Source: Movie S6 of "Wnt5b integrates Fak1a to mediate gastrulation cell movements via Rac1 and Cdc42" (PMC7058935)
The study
The authors lower the level of focal adhesion kinase Fak1a in zebrafish embryos with an antisense morpholino and test what the protein does in cell movements during gastrulation.

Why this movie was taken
It is one of four donor/host combinations in a cell transplantation experiment on lateral hypoblast cells. Donor embryos received a standard control morpholino (5 ng) plus rhodamine dextran, a tracer that fills the cells. At sphere stage, donor cells were moved into a non-fluorescent host injected with the fak1a morpholino. Single-panel greyscale epifluorescence: bright objects carry rhodamine; unlabelled host cells are not visible. Animal pole at the top, vegetal pole at the bottom; dorsal is probably to the right, but this is not stated for the movie. Recordings in this experiment lasted 30 min; the frame interval is not given, and there is no clock or scale bar. The file contains repeated frames, and its first and last usable frames look the same, so it may loop.

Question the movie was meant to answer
How do control donor cells change shape, extend protrusions and move in a host with reduced Fak1a, and in which directions?

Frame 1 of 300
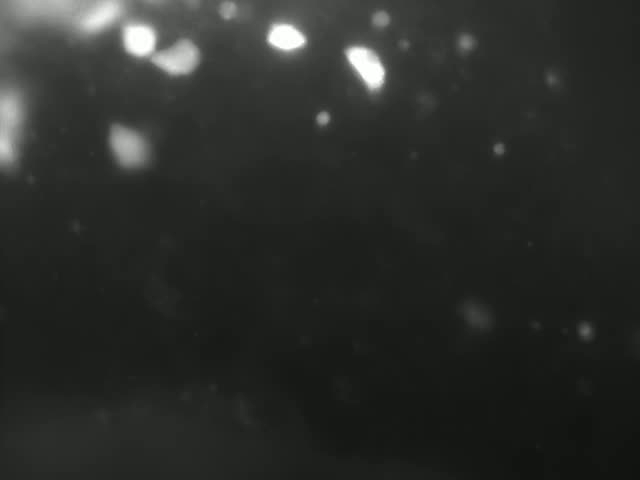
Lateral hypoblast cells, the internalised mesendoderm of the zebrafish gastrula, crawl between the overlying epiblast and the yolk cell. In normal embryos they first spread toward the animal pole, then converge dorsally, using actin-driven protrusions, adhesion to neighbours and probably contact with fibronectin-rich matrix. Fak1a, a kinase that in other cells relays integrin and growth-factor signals to Rho-family GTPases and governs adhesion turnover, could act inside each migrating cell or through the tissue around it. This transplant separates the two: donor cells keep their Fak1a, while the unlabelled host cells that surround them, filling the apparently empty space, have less. If donors migrate poorly here, the host environment needs Fak1a; if they migrate well, their own supply is largely enough.

At the start, the rhodamine-filled donors are scattered singly or in loose contact, mostly toward the animal side. Several are already polarised rather than round: one tapers to a point against its rounder neighbour, and another is wedge-shaped, elongated obliquely. The cytoplasmic tracer would show thin protrusions poorly, and none is clear yet. The small round spots are probably cell fragments or debris. One frame cannot reveal direction, so whether these tapered ends lead or trail remains open.

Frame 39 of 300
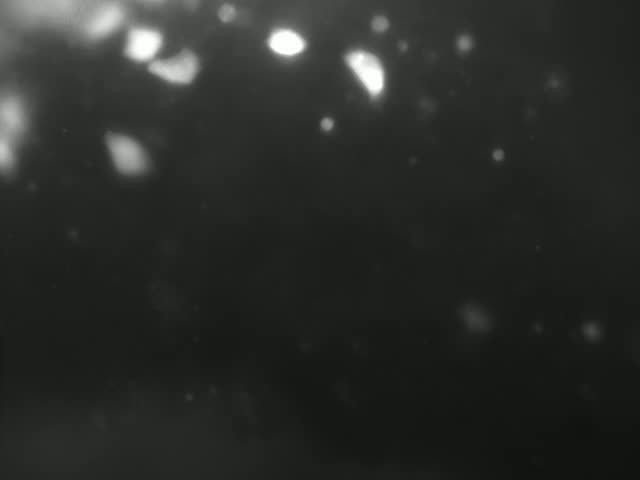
The control donors keep remodelling their shape, but over this interval they gain little ground of their own. Most of them, and several of the small round bodies among them, shift slightly vegetalward together. That shared step is probably tissue being carried by epiboly, or the embryo settling, rather than crawling. The faint bodies nearer the vegetal side move less or sideways, so the shift is not perfectly uniform.

Against this background, the touching pair rearranges: the rounder cell becomes more angular and edges toward the presumed dorsal side, while its partner slips slightly further vegetalward and flattens into a crescent whose tip still meets it. This suggests actomyosin reshaping the cortex while cell-cell adhesion holds the contact. The lone cell below them sharpens at its animal-side corner, yet its body does not follow. The other two bright donors largely keep their shapes. Donor Fak1a is therefore compatible with active shape change here, but directed migration is not yet evident.

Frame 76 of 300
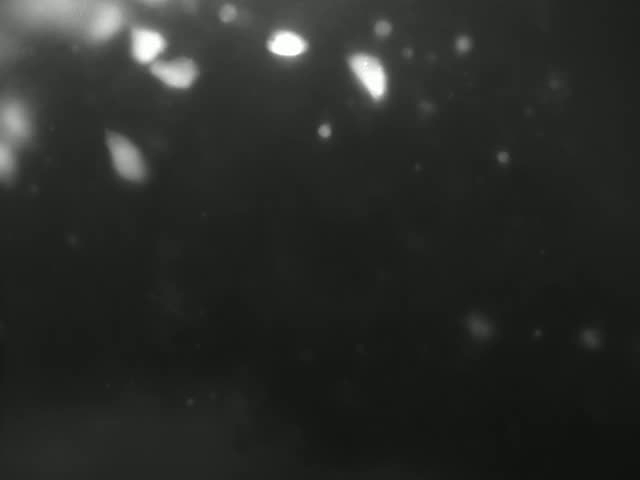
The donors continue to change shape more than they migrate, and the clearest case is the lone cell beneath the pair. It narrows from a broad teardrop into a spindle: its animal-side tip stays almost in place while its opposite end extends vegetalward. Its tip may be anchored to neighbours or matrix while actomyosin narrows the flanks or moving tissue draws out the body. A focus change could exaggerate the narrowing.

In the pair, the rounder cell edges a little further dorsally, as do the wedge-shaped donor and the blurred donors at the lateral edge, possibly early convergence. Its partner loses its crescent hollow and becomes club-shaped, with its narrow end still meeting the neighbour, so the contact persists. Only the bright oval barely moves; the wedge travels about as far as the other donors.

The shared vegetalward drift continues, but now the faint vegetal bodies move at least as far as most donors. This fits epiboly acting on different layers, though settling remains possible. No donor clearly advances toward the animal pole.

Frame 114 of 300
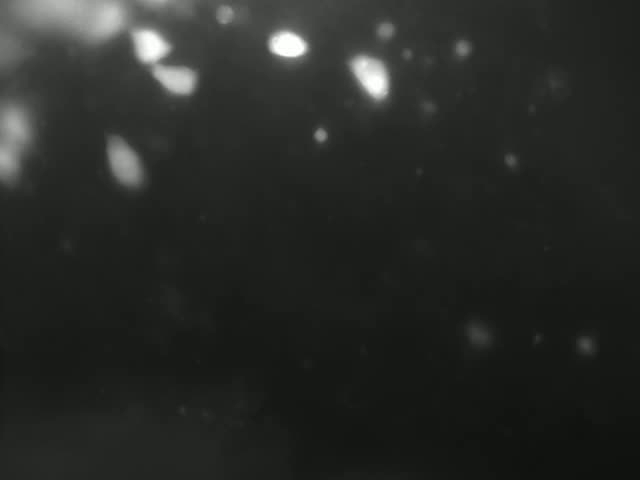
The partner in the touching pair now moves the most of the donors, and the way it moves points to traction on a cell contact. Its rounded body slips vegetalward, while its narrow end lengthens into a taper still meeting the upper cell, which sharpens toward the presumed dorsal side. Probably cadherin-based adhesion anchors that end as surrounding tissue carries the body away, although the partner could also be crawling vegetalward with its broad end leading.

The wedge-shaped donor broadens and blunts its vegetal end almost in place, which fits a change in cortical tension, with some uncertainty from focus. The lone spindle drifts vegetalward without filling out again, so its elongation is sustained rather than a brief contraction.

The drift is small near the animal side and larger among the vegetal bodies, some of which also slide away from presumed dorsal. This favours epibolic stretching over uniform settling, though embryo rolling remains possible. Control donors thus keep changing shape in the Fak1a-reduced host without clear, coordinated dorsal or animalward migration.

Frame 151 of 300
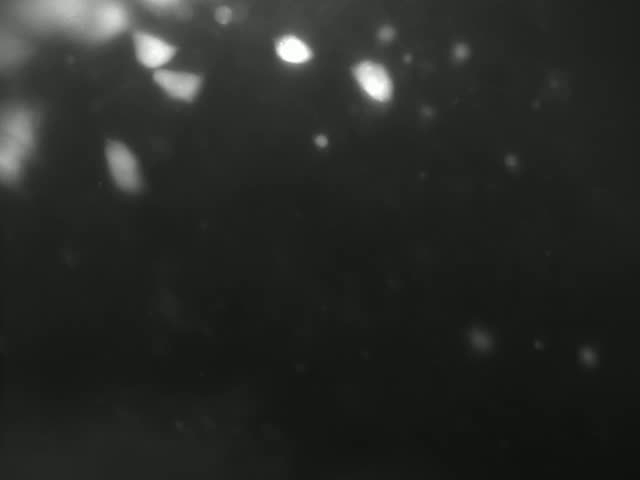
The control donors in the middle of the field now show a small dorsal component of movement, the first hint of convergence shared by several cells. The touching pair, the brightest oval donor and the wedge-shaped donor all step slightly toward presumed dorsal, whereas nearby round fragments sink vegetalward with almost no dorsal gain. That difference argues for cell crawling or local intercalation rather than uniform drift. It is not decisive, because the faint vegetal bodies gain about as much dorsally as the pair and the wedge, the steps are less than a cell length, and the lone spindle slips slightly the other way.

The partner's broad end changes early, from rounded to blunt and two-cornered, while its narrow end stays at the contact. This strengthens the idea that the broad end is an actin-driven front, although the tracer shows no thin lamella. The upper cell sharpens dorsally and the oval becomes more angular, so polarity is appearing in several donors.

Vegetalward displacement is uneven on the vegetal side: one faint body goes about twice as far as the donors, while another moves no further than they do. Epibolic stretching alone therefore does not account for it. No donor advances animalward.

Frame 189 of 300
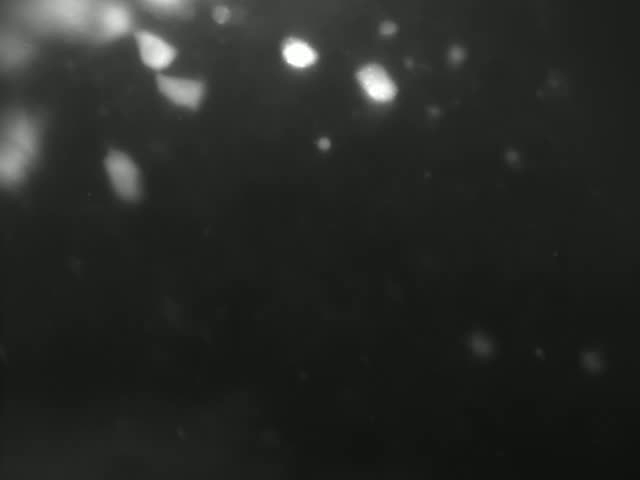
The control donors keep drifting vegetalward and slightly dorsally, but only the oval's dorsal movement still stands out as its own. It gains about twice as much dorsally as the small round fragment below the donors. The wedge-shaped donor and the pair's partner gain no more than about that fragment, and the upper cell less, so for them the shared convergence may be largely carriage by host tissue. The lone spindle slips straight vegetalward and widens a little.

Cell-autonomous change is clearer in shape. The upper cell of the pair blunts its dorsal point, keeping only a small tip, and becomes a teardrop tapering toward the blurred donor cluster, so its dorsal polarity weakens. The partner keeps its broad, cornered end dorsal-vegetal and its narrow end at the contact, consistent with adhesion under tension. The wedge also turns blocky as its animal-side point shortens.

Fragments on the dorsal side move in different directions, two of them animalward, probably in other layers or through local mixing. No donor cell migrates animalward.

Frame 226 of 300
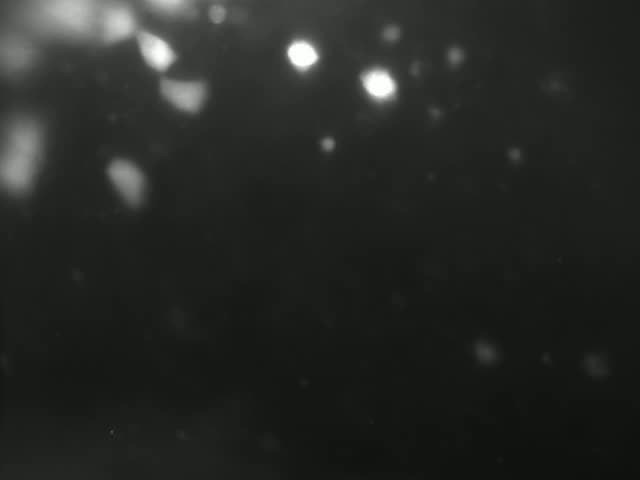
The wedge-shaped donor rounds up almost in place. Midway through the interval it draws in its blocky, elongated body within roughly a minute and a half, if the frames span 30 min evenly, losing about a fifth of its outline area and ending compact and brighter. Because widefield light sums rhodamine through the cell's depth, the brightening probably means that cortical actomyosin tension is making the cell thicker as its outline shrinks, although refocusing could contribute. It may be shedding a protrusive phase or rounding before mitosis, but no division is visible. The neighbouring oval also rounds slightly, so the angular polarity it showed earlier has not held.

The touching pair comes apart as far as the tracer can resolve. The upper cell slims while still tapering toward the blurred cluster, and a dark gap opens between it and its partner, whose narrow end blunts into a corner. The adhesion has probably given way as the partner is carried vegetalward, although a thread too thin for this tracer could still join them. The lone spindle broadens at its animal side while keeping a vegetal taper.

Donors, the nearby fragment and the vegetal bodies all gain slightly toward dorsal, with the lone spindle and vegetal bodies moving furthest vegetalward, which strengthens the reading of carriage by host tissue. Active shape change still yields no clear directed migration.

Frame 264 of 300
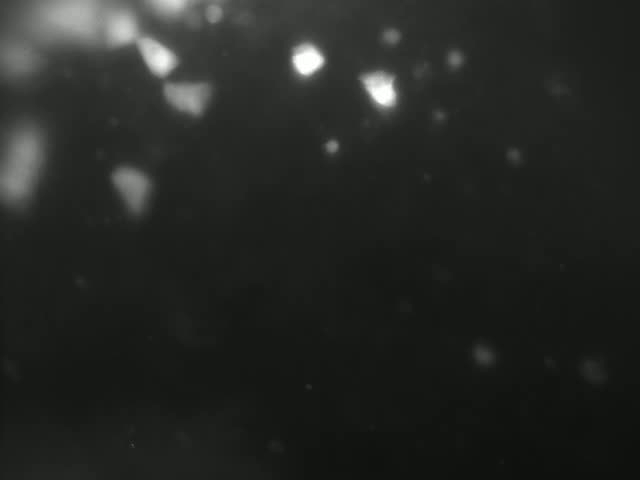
The wedge-shaped donor re-spreads after its rounded phase, which makes rounding for mitosis unlikely and favours a reversible contraction. It first pulls out a corner on its animal side, away from presumed dorsal. That side then thins into a dimmer, sheet-like region, and a second corner appears later, while the thick, bright body settles dorsal-vegetally. Actin polymerisation probably drives a broad lamella here as cortical tension relaxes, although the corners could be adhesions retained as the body is pulled away. This is the clearest protrusion so far, so donor Fak1a permits spreading in this host, but the body does not follow it animalward.

The oval turns more angular and, by the end, begins to dim along its animal side too. The pair's partner and the lone spindle sharpen vegetally, and the gap between the pair stays open.

The donors and nearby fragment still drift dorsal-vegetalward. Other bodies do not share one direction: the faint vegetal ones slip slightly away from presumed dorsal, while fragments on the dorsal side range from straight vegetal movement to dorsal gains matching the donors. Layers probably move differently here, so donor drift alone cannot be read as crawling.

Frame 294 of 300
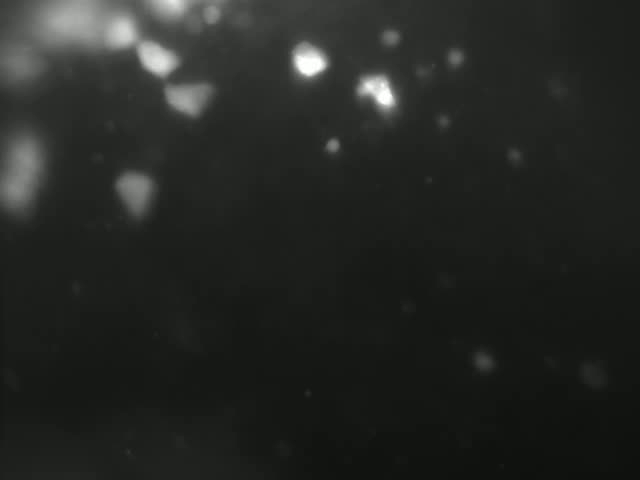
Two donors now spread from their animal sides or flanks while their bodies fail to follow. The wedge-shaped donor spreads sideways, away from presumed dorsal. A small extension appears on that flank midway through the interval, then fills with rhodamine-bearing cytoplasm, leaving the cell hooked around a notch while its brightest part shifts only slightly vegetally. A thick, mottled lobe fits a blunt, cytoplasm-filled protrusion better than a thin lamella. Actin growth or cortical pressure could drive it, or an unlabelled host cell may be indenting the donor.

The oval keeps a corner toward presumed dorsal, but its larger change is on the animal side. That edge holds its place while the thick, bright body draws back vegetally, leaving a dim region almost half the cell deep, with a rounded lobe visible for a time. It could be a lamella or bleb pushing animalward, or an adherent edge being stretched as the body is carried away; refocusing may exaggerate it.

The pair's upper cell shortens and broadens, still meeting the cluster but separated from its partner by a visible gap. The spindle becomes a vegetally pointed triangle and shifts dorsal-vegetally, while the fragment nearest the oval barely moves, so drift is not uniform.

Donors with their own Fak1a thus reshape and protrude, but in unaligned directions and with little net migration. This is compatible with the host environment needing Fak1a, though only the control-host transplants can test that.

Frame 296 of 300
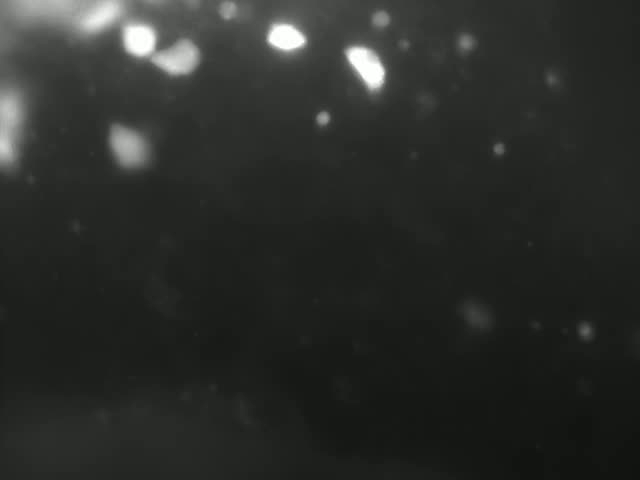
The embryo has not suddenly reversed its movements. All donors return at once to the positions and shapes of the first frame, including the tapered partner and the obliquely elongated wedge, so the recording has restarted and this apparent animalward jump is not migration.

The restart does allow net movement to be read by comparing start with end. The lone spindle, the pair's partner and the vegetal bodies were carried about one cell length, mainly vegetally. The oval, the wedge and the pair's upper cell moved only about half to just under one cell length, dorsal-vegetally. Because donors gained no clear animalward ground on neighbouring fragments, tissue carriage, probably epiboly, explains most of this displacement.

The oval and the pair's upper cell gained about twice as much dorsally as the fragment between the oval and the wedge, whereas the wedge and partner only about matched it. Several fragments nearer presumed dorsal gained as much as the upper cell, so only the oval clearly exceeds its surroundings. A weak active convergence may therefore exist in some donors. Fak1a-competent cells remain deformable and protrusive in this host, but their directed migration looks limited.

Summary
Lateral hypoblast cells move between epiblast and yolk using actin-driven protrusions, cortical tension and adhesion. Here, donors that keep their Fak1a sit in a host with less of it. If the frames span the 30 min evenly, ten frames are about one minute. Throughout frames 1–294, donors drifted vegetalward or dorsal-vegetalward by about half to one cell length. The vegetal bodies drifted at least as far as most donors, so host tissue, probably in epiboly, carried much of this movement.

Cell-autonomous activity showed mainly as reshaping. The lone cell narrowed to a spindle by frame 76, then became a vegetally pointed triangle by frame 264. The touching pair stayed joined until about frame 189, then a visible gap opened (frame 226) and remained. The wedge-shaped cell became blocky (frame 189), rounded (frame 226), put out corners and a dim animal-side sheet (frame 264) and extended a lobe away from presumed dorsal (frame 294). The oval also left a dim animal-side lobe as its thick body drew back vegetally (frames 264–294). Frame 296 restarts the recording; it is not a reversal.

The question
The movie answers the question partly. Control donors repeatedly taper, round up and put out blunt protrusions (frames 76, 189, 226, 264, 294). Those of the wedge and oval face the animal side or away from presumed dorsal, and the bodies do not follow. Comparing frames 1 and 294, donors move vegetalward with a variable dorsal component; none advances animalward. Only the oval clearly gains more dorsally than all the nearby fragments, so any active convergence is weak. In another transplant recording of the same study, Movie S3, donors move about two to nearly four times as far dorsally as the mean here while a small fragment among them hardly does, and some stretch along the dorsoventral axis; its donor and host are not identified in what I have, so it shows what strong convergence looks like rather than serving as a proven control. Limited directed migration here suggests that donor Fak1a alone may not suffice and that the host environment may need it. There is a precedent: mesendoderm cells in embryos lacking the secreted guidance cue Toddler lose directed lamellipodia, bleb more and are dragged along with epiboly (PMC9473572). The tracer hides thin protrusions, few cells are sharp, and dorsal is unconfirmed.

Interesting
First, the touching pair's axis turns from mostly dorsoventral to oblique, about 30° to 55° from the dorsoventral axis, before a gap opens between the cells (frames 1, 189, 226). Tissue stretching may have pulled on the adhesion until it gave way. I am confident of the turn and the gap, but not of the cause, and a fine thread could remain. Imaging labelled cadherin and membrane, and cutting the contact by laser while it is still intact, would test for tension.

Second, the wedge-shaped cell rounds within about a minute and a half, then re-spreads without dividing (frames 189–294). It may switch between contractile and protrusive states. In normal zebrafish gastrulae, mesendoderm cells alternate runs with directed actin-rich protrusions and tumbles with more blebs (PMC5010735); a cell stuck in tumbling would reshape without travelling. I am moderately sure the cycle is real, since focus may contribute. Confocal imaging of membrane, F-actin and myosin, with myosin inhibition, would test it.

Third, two small round bodies near the animal side move away from presumed dorsal while donors, and several other fragments, move toward it (frames 1 and 294). They may lie in a layer that slides over the hypoblast. Simple rolling of the embryo would not carry neighbours in opposite directions. The opposed motion is clear, but its meaning is uncertain. Three-dimensional tracking with labelled epiblast, hypoblast and yolk nuclei would distinguish these.

